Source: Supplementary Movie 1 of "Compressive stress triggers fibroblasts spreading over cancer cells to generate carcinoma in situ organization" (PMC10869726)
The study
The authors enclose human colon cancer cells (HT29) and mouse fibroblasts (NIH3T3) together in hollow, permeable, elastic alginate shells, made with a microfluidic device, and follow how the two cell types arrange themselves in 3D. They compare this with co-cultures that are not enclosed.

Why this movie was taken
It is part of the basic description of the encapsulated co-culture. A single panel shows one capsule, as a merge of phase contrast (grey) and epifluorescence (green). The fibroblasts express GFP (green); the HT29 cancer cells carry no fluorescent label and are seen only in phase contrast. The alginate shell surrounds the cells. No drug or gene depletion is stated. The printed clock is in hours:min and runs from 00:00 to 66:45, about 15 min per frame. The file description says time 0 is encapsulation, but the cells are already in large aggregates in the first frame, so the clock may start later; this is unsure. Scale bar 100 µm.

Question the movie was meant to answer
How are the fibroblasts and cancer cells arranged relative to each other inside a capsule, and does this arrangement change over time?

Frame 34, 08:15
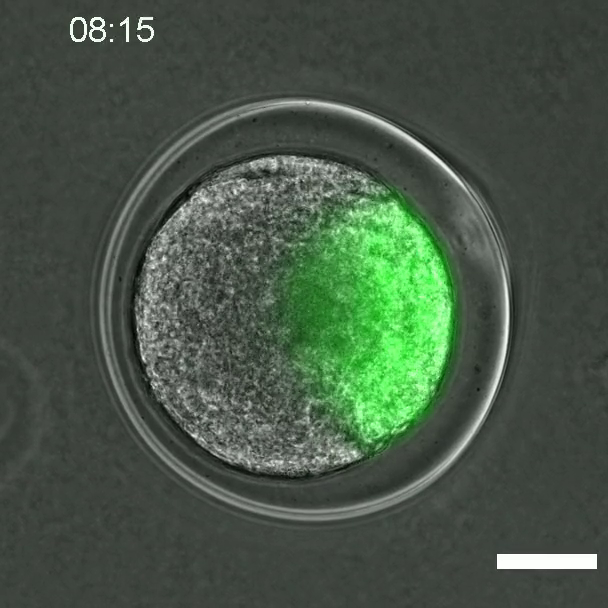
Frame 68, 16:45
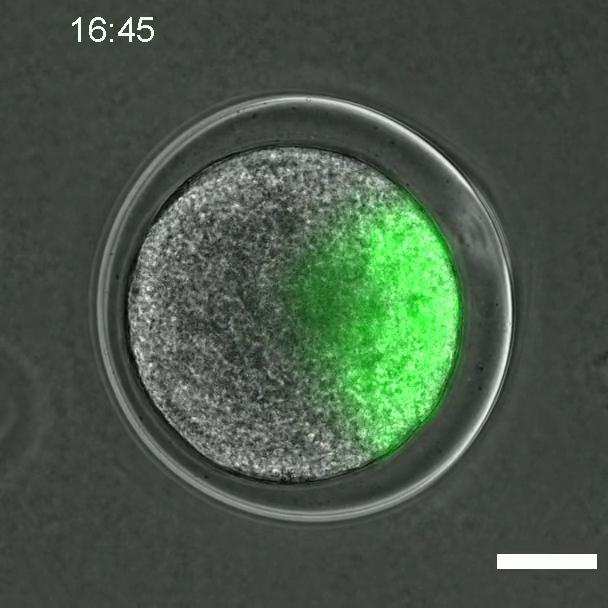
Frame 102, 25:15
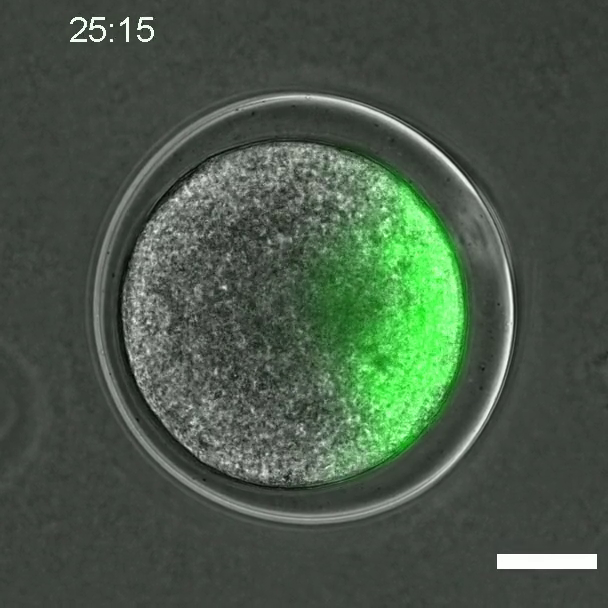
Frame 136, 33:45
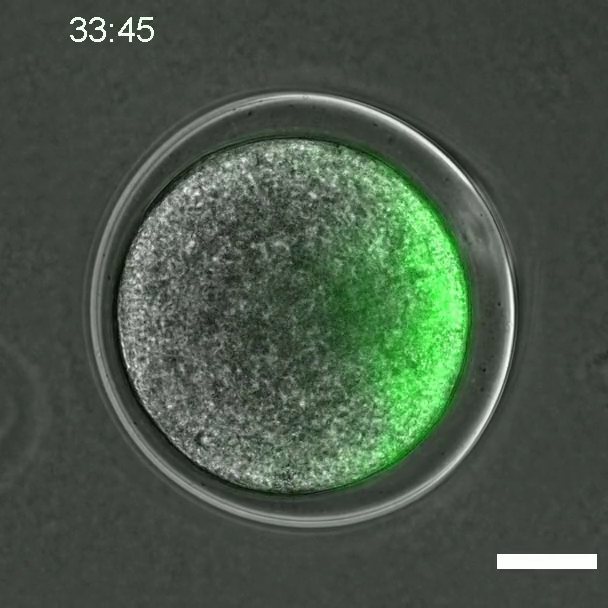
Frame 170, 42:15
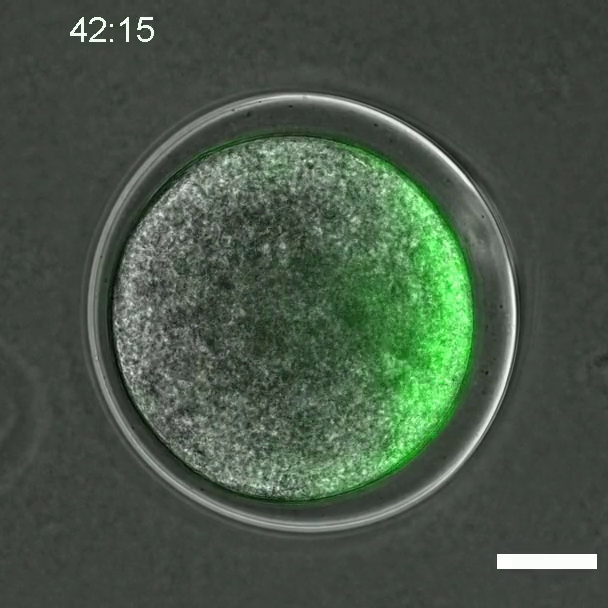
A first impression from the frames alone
Fibroblast spreading becomes visible only after the tissue has filled the shell. Seen: the fibroblasts stay a one-sided lobe while grooves remain. The last notch closes by about 16:45, and from about 20 h a thin GFP rim advances on both flanks, roughly 50 µm in 8 h. Established: the study's release movie shows spread fibroblasts retracting into a lobe after capsule dissolution. Inference: contact with the wall or the start of confinement may switch fibroblasts from a compact, non-wetting state to a spreading one, through adhesion to the boundary, pressure, or loss of free surface tension. This would be a confinement-triggered wetting transition. One capsule gives only a sequence in time, not a cause.

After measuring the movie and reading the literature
Fibroblasts spread only after capsule fills
In the one capsule measured, the fibroblast lump stayed put until the cells had filled the elastic shell and hours later spread as a thin layer along the wall, which is already the main result of the source paper.

While free space remains in the capsule, the fibroblasts form a compact lobe on one side of the cancer tissue; after the space is filled, they send a thin layer along the wall on both flanks. That sequence is seen in 1 of 1 capsule here. No movie can test its cause.

The GFP front, normalised to each frame's peak because brightness flickers, stayed within about 10° from 1 to 17 h. It then advanced about 68 µm on the lower flank and 36 µm on the upper between 20 and 28 h, so the first reader's "50 µm in 8 h" is right. Onset is 16.5-22.5 h by two methods at thresholds of 3-20%. Brighter thresholds disagree on the lower flank (8 to 28.75 h), because they follow the bulk lobe.

The last groove closes between about 9 and 15 h, somewhat before the stated 16:45; the upper groove is hard to time. Spreading therefore lags closure by about 3-13 h. The cap's outer face lay close to the wall from the start, and the shell was already stretching before closure. Contact alone is a weak candidate, but pressure, age and fill rise together. My pressure estimate at onset, 1 to 2.8 kPa, is rough.

A second capsule, seen by two-photon (Movies 3 and 4), also spreads, but does not settle the order: its onset moves between 14.3 and 23.7 h with threshold, and a thin tip appears while an indentation persists. A third, released from its shell, shows the reverse, with coloured area falling to about 45%.

The source paper reports all this as its central result. It times wrapping from confluence in 79 capsules, over 0-30 h, labels confluence and onset of spreading separately, shows no wrapping in open wells and uses wetting language. Blocking growth keeps pressure near 2 kPa, and about 25-30% of capsules wrap, against about 83% of controls at 35 h. Fibronectin and N-cadherin are needed; blebbistatin and Y-27632 do not block spreading; fibroblast tension stays the higher one, so tension alone does not explain it.

Evidence against a sharp pressure threshold is in the same figures: about 15 of some 76 capsules start at 0.5-3 kPa, and one control group is half wrapped at day 0.

So confinement is supported by the paper, wall adhesion is plausible, and contact alone or tension alone is unlikely. The finding is the authors' own conclusion, and interest is low.

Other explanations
1) Wall contact or full closure alone is the switch (about 10%). For: spreading follows closure; some capsules wrap within hours of confluence. Against: the cap's outer face lies within a few px of the fitted wall from the start without advancing, and growth-blocked confluent capsules stop gaining wrapped cases.
2) Fixed culture age (about 3%). For: one capsule cannot separate age from fill. Against: open-well co-cultures never wrap in 15 days, and release reverses wrapping. Untested in the movie.
3) Simple change in relative surface tension as sole cause (about 5%). For: cancer-tissue tension about doubles under compression; myosin IIA loss in cancer cells delays wrapping to about 30% at day 3-4. Against: fibroblast tension stays higher than cancer tension even after compression; lowering it by N-cadherin or fibronectin loss delays or blocks spreading.
4) Slow laying of fibronectin on the wall sets the lag (compatible with the best explanation, as its means). For: fibronectin lies at the capsule side of the front and strong depletion nearly abolishes spreading. Untested here.
5) Imaging artefact: flicker, focus or out-of-focus glow (under 2%). Against: normalised front, 2 of 2 flanks, thresholds of 3-20%, and spreading resolved by two-photon in a second capsule. Glow may bias the faintest thresholds.

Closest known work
PMC10869726 (source, opened): the same observation, aligned to confluence, with most of the tests the first reader proposed (many capsules, open wells, release, myosin/ROCK inhibition, fibronectin and N-cadherin loss) and a growth block that separates pressure from confinement. What is left as new: only a rim-angle curve for this single capsule; shell stiffness was not varied in what I read.
PMC13684131 (passages opened): surface tension of tumour-fibroblast spheroids, where a fibroblast shell forms in only two conditions; cites the source paper. Different: no growth-filled elastic shell in the passages read, and no onset of spreading.
PMC8274916 (search abstract only): capsule-derived pressure is not a direct measure of the pressure on tumour cells; a caution on all kPa values.
PMC11285874 (search abstract only): aggregates spreading on adhesive micropatterns; different geometry.

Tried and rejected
First segmentation by texture mask leaked into the shell and was discarded; replaced by a radial edge search with circle fit, whose edge still fails inside the brightest GFP after about 13-15 h. A second edge measure for the notches was added: it finds the lower notch well but is at its noise limit on the upper one, so my earlier closure time of 11-12 h was widened to 9-15 h and the lag from 5-10 h to 3-13 h. My earlier statement that Movie 3 is flat until 21 h did not survive a threshold check (onset 14.3-23.7 h). The green channel alone is dominated by phase texture and does not show the thin rim. In Movie 3 a thin lower tip is visible from about 12-16 h while an indentation remains at the upper right, which goes against a strict closure-first rule.

